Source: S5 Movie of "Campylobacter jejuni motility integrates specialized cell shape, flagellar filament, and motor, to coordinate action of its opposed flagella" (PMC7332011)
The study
C. jejuni is a helical bacterium with one flagellum at each pole. The authors made strains whose flagellar filaments can be fluorescently labelled and filmed live cells at high speed, to ask how two flagella at opposite poles are used together for swimming.

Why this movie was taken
It is part of the description of how labelled cells change swimming direction. The strain is EJC28 (flaA S397C), treated as wild type in the paper. Filaments are labelled with DyLight 488 maleimide and the cell body with the membrane dye FM 4-64; in the two-colour image green should be filament and red the cell body (colours inferred from the dyes). The text discusses these events in high-viscosity medium (MH broth with methylcellulose); the concentration for this movie is not stated. Single panel, epifluorescence, probably 400 frames/s (2.5 ms per frame), 0.33 s in total. Field 13.0 × 7.2 µm (65 nm per pixel). No clock or scale bar is visible in the two frames checked.

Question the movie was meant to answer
What do the two flagellar filaments and the cell body do before, during and after a change in swimming direction?

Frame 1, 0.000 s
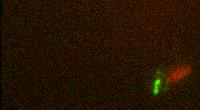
*Campylobacter jejuni* is a short helical rod with a rotary flagellar motor at each pole, powered by ion flow across the inner membrane (mainly protons, by most accounts). Each motor turns a helical flagellin filament through a flexible hook. If both filaments simply trailed outward from opposite poles and turned the same way, their thrusts would oppose each other. In work on this species, the leading filament wraps back around the cell body while the lagging one extends behind, so both push the same way; reversal requires the two to exchange roles. Chemotaxis signalling through CheY normally governs motor switching. Here the FlaA cysteine lets DyLight 488 mark the filaments, while FM 4-64 marks the body's membrane, so the film can ask which filament wraps or unwraps, and in what order, as the cell turns.

At this moment the cell presents a blurred body about 1.5 µm long, with a bright filament stretch of about 1 µm beyond one pole, angled steeply to the body axis. That filament is probably extended from the near pole, with fainter signal around it from out-of-focus or rotating parts. No second filament is resolved along the body or at the far pole, so wrapping cannot be judged, and one frame gives no swimming direction.

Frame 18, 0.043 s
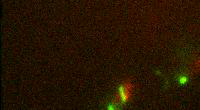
The first cell is swimming body first out of the field at very roughly 30–40 µm/s, so the filament seen earlier belongs to its lagging pole and pushes from behind. Its bright part alternates within a few milliseconds between a slanted bar and a compact spot while following the body, probably because different stretches of a rotating helix pass through the shallow focal plane. The earlier steep angle is therefore better read as one in-focus stretch of a helical turn than as a filament bent off the body axis. The cell's leading filament remains unresolved.

A second cell has now swum in and shows both parts of the propulsive arrangement. An oblique filament band overlaps its body, as expected for a turn of a wrapped leading filament, while a separate filament signal follows behind, probably the lagging one. With the body advancing ahead of that signal, both filaments probably push the same way. Neither cell has reversed yet.

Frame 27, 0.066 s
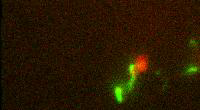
The second cell is still swimming body first, covering about 2 µm in 23 ms (roughly 85-90 µm/s if the frame rate is right), and its filaments now show how the thrust arises. Oblique turns appear over the body, then slip toward and beyond its rear as it advances, with a fresh turn appearing farther forward roughly every 10 ms. Such rearward-travelling helical waves push fluid back and the cell forward, and suggest rotation near 100 Hz. The same rearward motion on and behind the body supports thrust in one direction from both places.

The current frame also shows a faint strand joining successive bright turns, so the on-body and trailing signals need not mark two separate filaments, as the last note suggested; a wrapped filament could extend past the rear pole and overlap the lagging one.

The first cell continues outward with its filament behind. A second, softer filament patch sharpens on the other flank of its path and travels out with it, so this may be the cell's other filament, although a separate swimmer could also explain it. Neither cell has reversed, and no unwrapping is visible.

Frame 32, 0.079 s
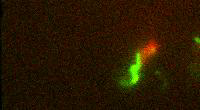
The second cell keeps running body first, advancing about 1.1 µm in 12.5 ms (roughly 85-90 µm/s at the assumed frame rate), and one filament turn can now be followed along its body. The turn crosses mid-body, slips to the rear and then passes behind, while fresh filament signal appears toward the front. This strengthens the case for a wrapped leading filament.

The turn also drifts slightly backward relative to the medium while the body advances, as expected of a rotating helix that slips as it pushes fluid back. Over the run so far, turns on the body still recur about every 10 ms, near 100 Hz, while the trailing pattern cycles somewhat faster, near 115 Hz. The two filaments therefore need not turn at one common rate, though overlapping strands make the trailing figure less certain.

The trailing signal outshines the on-body signal, perhaps because the wrapped filament's end overlaps the lagging filament, but two strands are not separated. The turns keep moving rearward, so neither a switch nor unwrapping has begun. The first cell is leaving the field without reversing, with the second patch beside its path.

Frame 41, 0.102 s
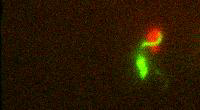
The second cell has faltered and turned, and this may be the opening of a directional switch. After about 0.4 µm more on its old heading, its body nearly stalled for several milliseconds while its axis began to swing by roughly 40 degrees. It then moved on at around 50 µm/s along a heading about 25 degrees away from the earlier one, so it covers roughly 0.9 µm in 23 ms overall (about 40 µm/s, down from nearly 90). The trailing filament mass lagged behind and shifted mainly sideways.

The filament on the body is now clear: one strand lies along the flank, shifts over the body, and finally curves across its rear half and up the opposite side. This is the best evidence yet for wrapping. The steady rearward passage of turns has given way to this sideways shift, and the trailing signal briefly split into three patches, probably rearranged turns or two filaments separating.

One or both motors may be slowing or changing direction, but tilt out of the focal plane could also shorten the body and hide movement. Neither unwrapping nor backward swimming is visible. The first cell left without reversing.

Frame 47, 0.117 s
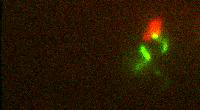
The second cell's two filaments now seem to be separating behind the body, the clearest sign so far that the propulsive arrangement is coming apart. The oblique strand across its rear half gives way to a compact spot that stays there for about 10 ms, longer than a turn previously took to cross the body. A fainter strand then appears beside the rear, distinct from the bright trailing filament and apparently running from that spot. It is probably the free end of the wrapped filament, splaying away as its motor slows or switches, though a poorly focused turn of the trailing helix could look similar.

The trailing filament completes about one more cycle in 7.5 ms, then changes little in the last 2.5 ms. The body meanwhile advances roughly 0.6 µm at about 50 µm/s on its new heading, nearly all within 12 ms, then almost stops. Tilt may exaggerate that halt. Filament remains on the body and no backward swimming has begun.

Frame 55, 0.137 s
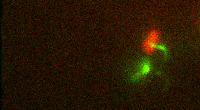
The second cell has reversed: its body now moves toward its former rear, covering about 0.8 µm in 20 ms (roughly 40 µm/s), so the near-stop just before was the turning point. This happens before unwrapping is complete. The strand beside the body is now continuous with the filament crossing the rear half and holds a hooked arc while the other filament keeps cycling. That weakens the idea that it was a turn of the trailing helix. Its free end barely moves in the medium as the body backs past it, so its motor has probably slowed, paused or just begun to switch.

The other filament, now ahead of the moving body, is still extended. It holds nearly the same shape for about 5 ms at the turning point, then cycles at only about 60 Hz, with its turns moving from the outer end toward the cell, opposite to the earlier waves away from it. That is expected if its motor has reversed and is pulling the cell, and other work on this species says both flagella switch rotation during a change of direction (PMC12445086). Little more than one cycle is visible, so the rate is tentative. It has not visibly wrapped.

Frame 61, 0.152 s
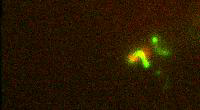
The second cell has nearly exchanged the roles of its two filaments. The former lagging filament, extended ahead of the reversed body at first, gathers near the new front pole and then folds back across the body within about 5 ms, its outer part swinging from ahead to beside the cell. It is probably starting to wrap. The paper's companion films report that wrapped swimming persists without CheY and that paralysed filaments do not wrap, so wrapping needs a turning motor but not a reversed one. Here the motor may be leaving its brief pulling rotation, with the flexible hook bending and drag carrying the filament back, which the film cannot test. It could still merely lie across the body, since no travelling turns are resolved there yet.

The former leading filament is being left behind. Its oblique strand barely moves in the medium while the body withdraws about 1.2 µm (roughly 80 µm/s), and a spot appears beyond the new rear pole, so spot and strand are probably turns of one unwrapped, now lagging helix. The body seems to slide out of this coil, with its axis turning as it goes. Here reversal and release of the old wrap precede formation of the new one.

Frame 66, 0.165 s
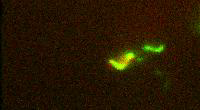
The second cell has completed its switch and is running in the new direction, with its filaments' roles exchanged. The new leading filament is now convincingly wrapped and turning: one of its turns appears near the new front, crosses the body and passes the rear pole over about 10 ms, and the on-body pattern repeats about every 7.5-8 ms (near 125-130 Hz). This resolves the last note's doubt about whether that filament merely lay across the body.

The former leading filament now trails as a continuous wavy strand, faintly linked to the rear of the body at first. Its bend also shifts rearward in the medium as the cell advances, so it has probably resumed driving rather than being simply dragged. With both filaments pushing fluid back, the cell covers about 1.2 µm in 12.5 ms (roughly 100 µm/s), slightly faster than its earlier run. The companion films report left-handed filaments and counterclockwise motors at both poles. Folding the leading filament back turns its helix to point rearward, so both motors can keep the same sense, each viewed from outside its own pole, and still push together, as modelled for extended-and-wrapped swimming in Helicobacter suis (PMC6158295). The film doesn't show either motor's sense directly.

A faint, unfocused filament signal flickers at the edge where the first cell left, perhaps that cell returning or another swimmer.

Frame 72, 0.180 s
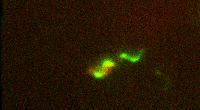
The second cell has settled into a steady run in its new direction, with no sign of another switch. It covers about 1.4 µm in 15 ms (roughly 90 µm/s) along a nearly straight path. Both filaments repeat their shapes every 7.5 ms for two cycles: a fresh turn appears at the front pole and slips rearward along the body, while the trailing strand cycles between a wave and a separate spot and bar.

The matching period suggests both helices turn near 130 Hz and keep a stable phase. They may be coupled through the fluid or the body, or simply driven at similar speeds; three frames per turn would hide small differences. The cell gains about 0.7 µm per cycle, less than the apparent spacing between turns, as expected with slip.

The membrane signal shows through on alternating sides of the wrapped filament, partly because the filament masks it. In flagellated bacteria the body counter-rotates to balance motor torque, but that rotation cannot be measured here.

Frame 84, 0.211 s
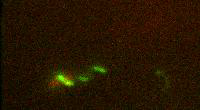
The second cell keeps running in its new direction, with its new leading filament still wrapped and the other still trailing, and no new switch begins. The body covers about 2.7 µm in 31 ms (roughly 85-90 µm/s). A faint filament-like arc, probably a shed fragment or part of an out-of-focus cell, stays put meanwhile, so this is swimming rather than drift of the medium.

The filament turns on the body and behind it both recur slightly more slowly than before, about every 8.5-9 ms, so the wrapped filament turns near 115 Hz and the trailing one near 110 Hz. They remain nearly in step, with the trailing filament losing only about a quarter of a turn over this interval. Such close rates fit weak coupling through fluid or body, but also two motors carrying similar loads.

The trailing strand keeps several turns aligned behind the rear pole, so the role exchange has held for tens of milliseconds as a stable run.

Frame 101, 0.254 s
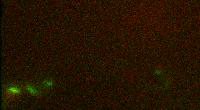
The second cell is holding its new run until it reaches the edge of the field, with no new reversal. It covers about 3.4 µm in 43 ms (roughly 80 µm/s), so the exchanged arrangement has now lasted about 0.1 s since the wrapped filament took over. Its new leading filament still drives: turns keep slipping rearward along the body at about 120 Hz, as expected of a wrapped, rotating helix.

The trailing strand cycles through a shallow wave, a deeper bend and separate patches more slowly, returning about every 10 ms, near 96-100 Hz. The two filaments therefore fall out of step, slipping by about one whole turn over 40 ms. At the start of the interval a bright turn over the body coincides with a single bar behind, but later the same on-body turn accompanies a wave or two patches. The filaments are thus not locked in phase here, and each probably turns at a rate set by its own motor and load. The aligned row of turns at the end is a passing coincidence of phase. Dimming of both filaments and body probably reflects loss of focus or bleaching.

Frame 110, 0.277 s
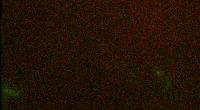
The second cell carries its new run out of the field, body first and then trailing filament, without switching again. The membrane signal and the last turn over the body reach the edge by about 0.264 s. After that only the former leading filament remains in view, still following behind and still changing shape cyclically, so its motor is probably driving it to the end.

The trailing pattern now repeats about every 10 ms: a wave with separate patches alternates with a single bar or spot. This further supports rotation near 100 Hz. Matching shapes lie about 0.7 µm farther along per cycle, giving roughly 70–75 µm/s. The earlier run at near 130 Hz also gained about 0.7 µm per turn, so speed may have fallen with rotation after all, as expected when viscous drag dominates, although tilt could shorten the apparent path.

The last dimming comes with the filament's tail leaving or defocusing. The faint arc stays put, so it belongs to neither swimmer's propulsion.

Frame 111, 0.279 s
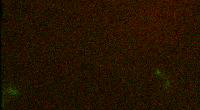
The second cell's trailing filament is still finishing its exit, and nothing in this single 2.5 ms step suggests another switch. Its last visible stretch changes from a slanted streak reaching the field edge to a more compact patch just inside it. This fits a different part of a rotating helix passing through focus, as in earlier cycles, but the signal is now so faint that noise could account for some of the change. One step cannot test the roughly 100 Hz estimate. At 70–75 µm/s the filament should advance only about 0.2 µm, too little to measure against this change of shape.

The faint arc, seen now mainly as its two brighter ends, keeps its position, so it remains unconnected to the swimmer. No cell body is resolved in the membrane channel, only diffuse haze, so the body's behaviour beyond the edge is unknown.

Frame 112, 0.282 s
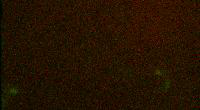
The system shows no resolvable change over this 2.5 ms step. The last visible part of the second cell's trailing filament remains a compact patch just inside the edge, in nearly the same place and somewhat fainter. This doesn't mean its motor has stopped. At the earlier run speed the filament would advance only about 0.2 µm, and the rearward slip of a rotating helix's turns could offset part of that shift in a bright patch. The patch is also too close to the noise to judge its rotation.

The two ends of the stationary arc keep their positions, and their small changes in relative brightness are within flicker, so it still looks like a shed fragment or out-of-focus material rather than a swimmer. No cell body or new filament is resolved elsewhere, so this step adds nothing about switching.

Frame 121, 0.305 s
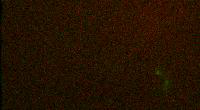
The second cell's trailing filament is still turning as it leaves, so the run that began after the switch shows no visible break up to its exit. The compact patch of its tail gives way to a fainter patch with signal nearer the edge. A similar compact patch then returns 7.5 ms later, about 0.6 µm farther along. That is roughly 80 µm/s, close to the earlier run, and it settles the last note's doubt about whether this filament was still moving. One cycle with one intermediate frame seen cannot decide between 100 and 130 Hz. Only a trace remains at 0.294 s and none by 0.297 s, about 0.17 s after the turning point.

The arc left behind, about 1 µm between its ends, stays put and shows no travelling turns, so no motor is driving it. If it is a shed filament, either the viscous medium or attachment to the glass probably holds it. No swimmer now remains in view.

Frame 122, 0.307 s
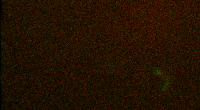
No swimmer remains in view, and the system shows no resolvable change over this 2.5 ms step, so it adds nothing about switching. The stationary arc keeps both ends in place, still about 1 µm apart. Its lower end looks more slanted than before, but that change is within the noise and compression of so faint a signal and is not evidence of a turning motor.

The lack of movement in one step says little about whether the arc is attached. A free filament fragment this long would probably diffuse less than 0.1 µm in 2.5 ms, even in water. Its stillness over the preceding tens of milliseconds is the better evidence that viscous medium or attachment to the glass holds it, if it is indeed a shed filament. The membrane channel shows only diffuse haze, with no cell body, and the striping at the field edge is a compression effect rather than a returning filament.

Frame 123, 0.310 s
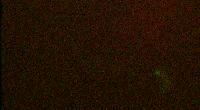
No swimmer is in view and the system shows no resolvable change over this 2.5 ms step, so nothing is added about switching. The stationary arc keeps its place. Its lower end has lost the slant seen one frame ago and now looks more upright, with faint signal reaching toward the upper end. This supports treating the slant as noise, and the faint link fits one continuous curved filament, though signal this weak cannot establish it.

The arc shows no directional movement, unlike the trailing filament, whose turns shifted visibly from frame to frame while its motor was driving it. A shed or otherwise undriven filament therefore remains the likeliest reading, with part of an out-of-focus cell still possible. The membrane channel shows only uneven haze without a body outline, probably from unbound dye, background light or cells far from focus.

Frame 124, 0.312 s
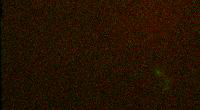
No swimmer is in view and the system shows no resolvable change over this 2.5 ms step, so the account of the switch stands as it was. The stationary arc keeps both ends in place. Its lower end and the faint link between the ends look weaker than one frame ago, but the difference is within flicker, so it shows neither a filament breaking nor one turning out of focus.

The link therefore remains weak evidence that the arc is one continuous filament. An undriven, probably shed filament is still the likeliest reading. The membrane channel again shows only diffuse haze with no body outline, so neither the departed cell nor a new one has entered, and what the second cell did beyond the edge stays unknown.

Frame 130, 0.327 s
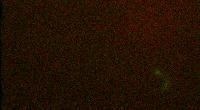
No swimmer enters before the film ends, and the system shows no resolvable change over these last 15 ms. The stationary arc keeps both ends in place, with the faint link between them coming and going within flicker. At 100-130 Hz, a driven filament would have made about one and a half to two turns in this time, and the trailing filament's turns shifted plainly over shorter intervals. The arc shows no such travelling pattern, so it is probably undriven, most likely a shed filament, although out-of-focus cell material remains possible.

The account of the switch therefore stands on one event in the second cell. Its body reversed before the old leading filament was fully released, the former lagging filament then folded back and wrapped, and the new run lasted until the cell left view. The motor reversals behind this sequence are inferred from filament movement, and the film doesn't show what triggered them.

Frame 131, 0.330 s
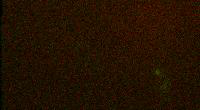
No swimmer is in view and the system shows no resolvable change over this further 2.5 ms step, so the account of the switch stands. The last note treated its interval as the film's end, but recording continued to this frame.

The stationary arc keeps both ends in place, still about 1 µm apart. Its upper end is a compact spot, while its lower end is broader and fainter, perhaps because that part lies farther from focus, and the link between them is barely above the noise. A filament driven at 100-130 Hz would turn through roughly a quarter to a third of a revolution in one step, but this single comparison is too noisy to test that. The arc's fixed position over many earlier frames remains the better evidence that it is undriven, probably a shed filament. The membrane channel shows only haze without a body outline.

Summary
*Campylobacter jejuni* swims with a rotary motor and helical filament at each pole. The leading filament wraps around the body and the lagging one trails, so both push fluid rearward. A first cell left the field without reversing. A second, in view by 0.043 s, ran at roughly 80-90 µm/s until about 0.079 s, with filament turns passing backward along its body. It then briefly stalled, swung its axis and moved on at about 50 µm/s on a new heading, before its filaments separated and it nearly stopped at 0.117 s. By 0.137 s it had reversed, with the former lagging filament extended ahead and its waves running toward the cell at about 60 Hz. Between 0.137 and 0.152 s that filament folded over the body while the former leading one was left behind. By 0.165 s the new leading filament was wrapped and turning, and the trailing one was driving again. This run lasted until the body left near 0.264 s and its filament by 0.297 s. Motor switching is inferred from filament motion, and absolute rates depend on the assumed frame rate.

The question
The movie answers this partly: the sequence is fairly clear, but in one cell only. Before the change (0.066-0.079 s), one filament is probably wrapped and one trails. During it (0.079-0.117 s), the cell falters, turns and slows, and the wrapped filament's end separates. The body then moves toward its former rear before the old wrap is fully released (0.137 s), and the former lagging filament folds back (0.137-0.152 s). Afterward (0.165-0.254 s), the filaments have exchanged roles and the body runs steadily in the new direction. Shallow focus hides continuous strands, so the exact unwrapping moment, filament handedness and each motor's switching time remain unresolved.

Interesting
1. The former lagging filament folded over the body within about 5 ms, less than one rotation at 100-130 Hz. Hook or filament-base buckling might trigger wrapping, with drag completing it. The fold is fairly certain, the mechanism a guess. Hook-stiffness mutants and graded viscosity, filmed at over 1,000 frames/s, could test it.

2. Both filaments turned nearly in step early in the new run (about 120-125 Hz). Later the wrapped one held near 120 Hz while the trailing one slowed to near 96 Hz, slipping a full turn in about 40 ms. Each might follow its own motor and load, with at most weak coupling. The slip is fairly certain, its cause a guess. Faster filming in graded viscosity would separate load from coupling.

3. The body axis swung before and during the exchange, and the outgoing path lay roughly 45 degrees from a straight retrace of the incoming one. Unequal release and rewrapping could steer the cell. The change of heading is real in projection, though tilt confuses its size. Three-dimensional tracking of many switches would give turn angles and relate them to filament timing.

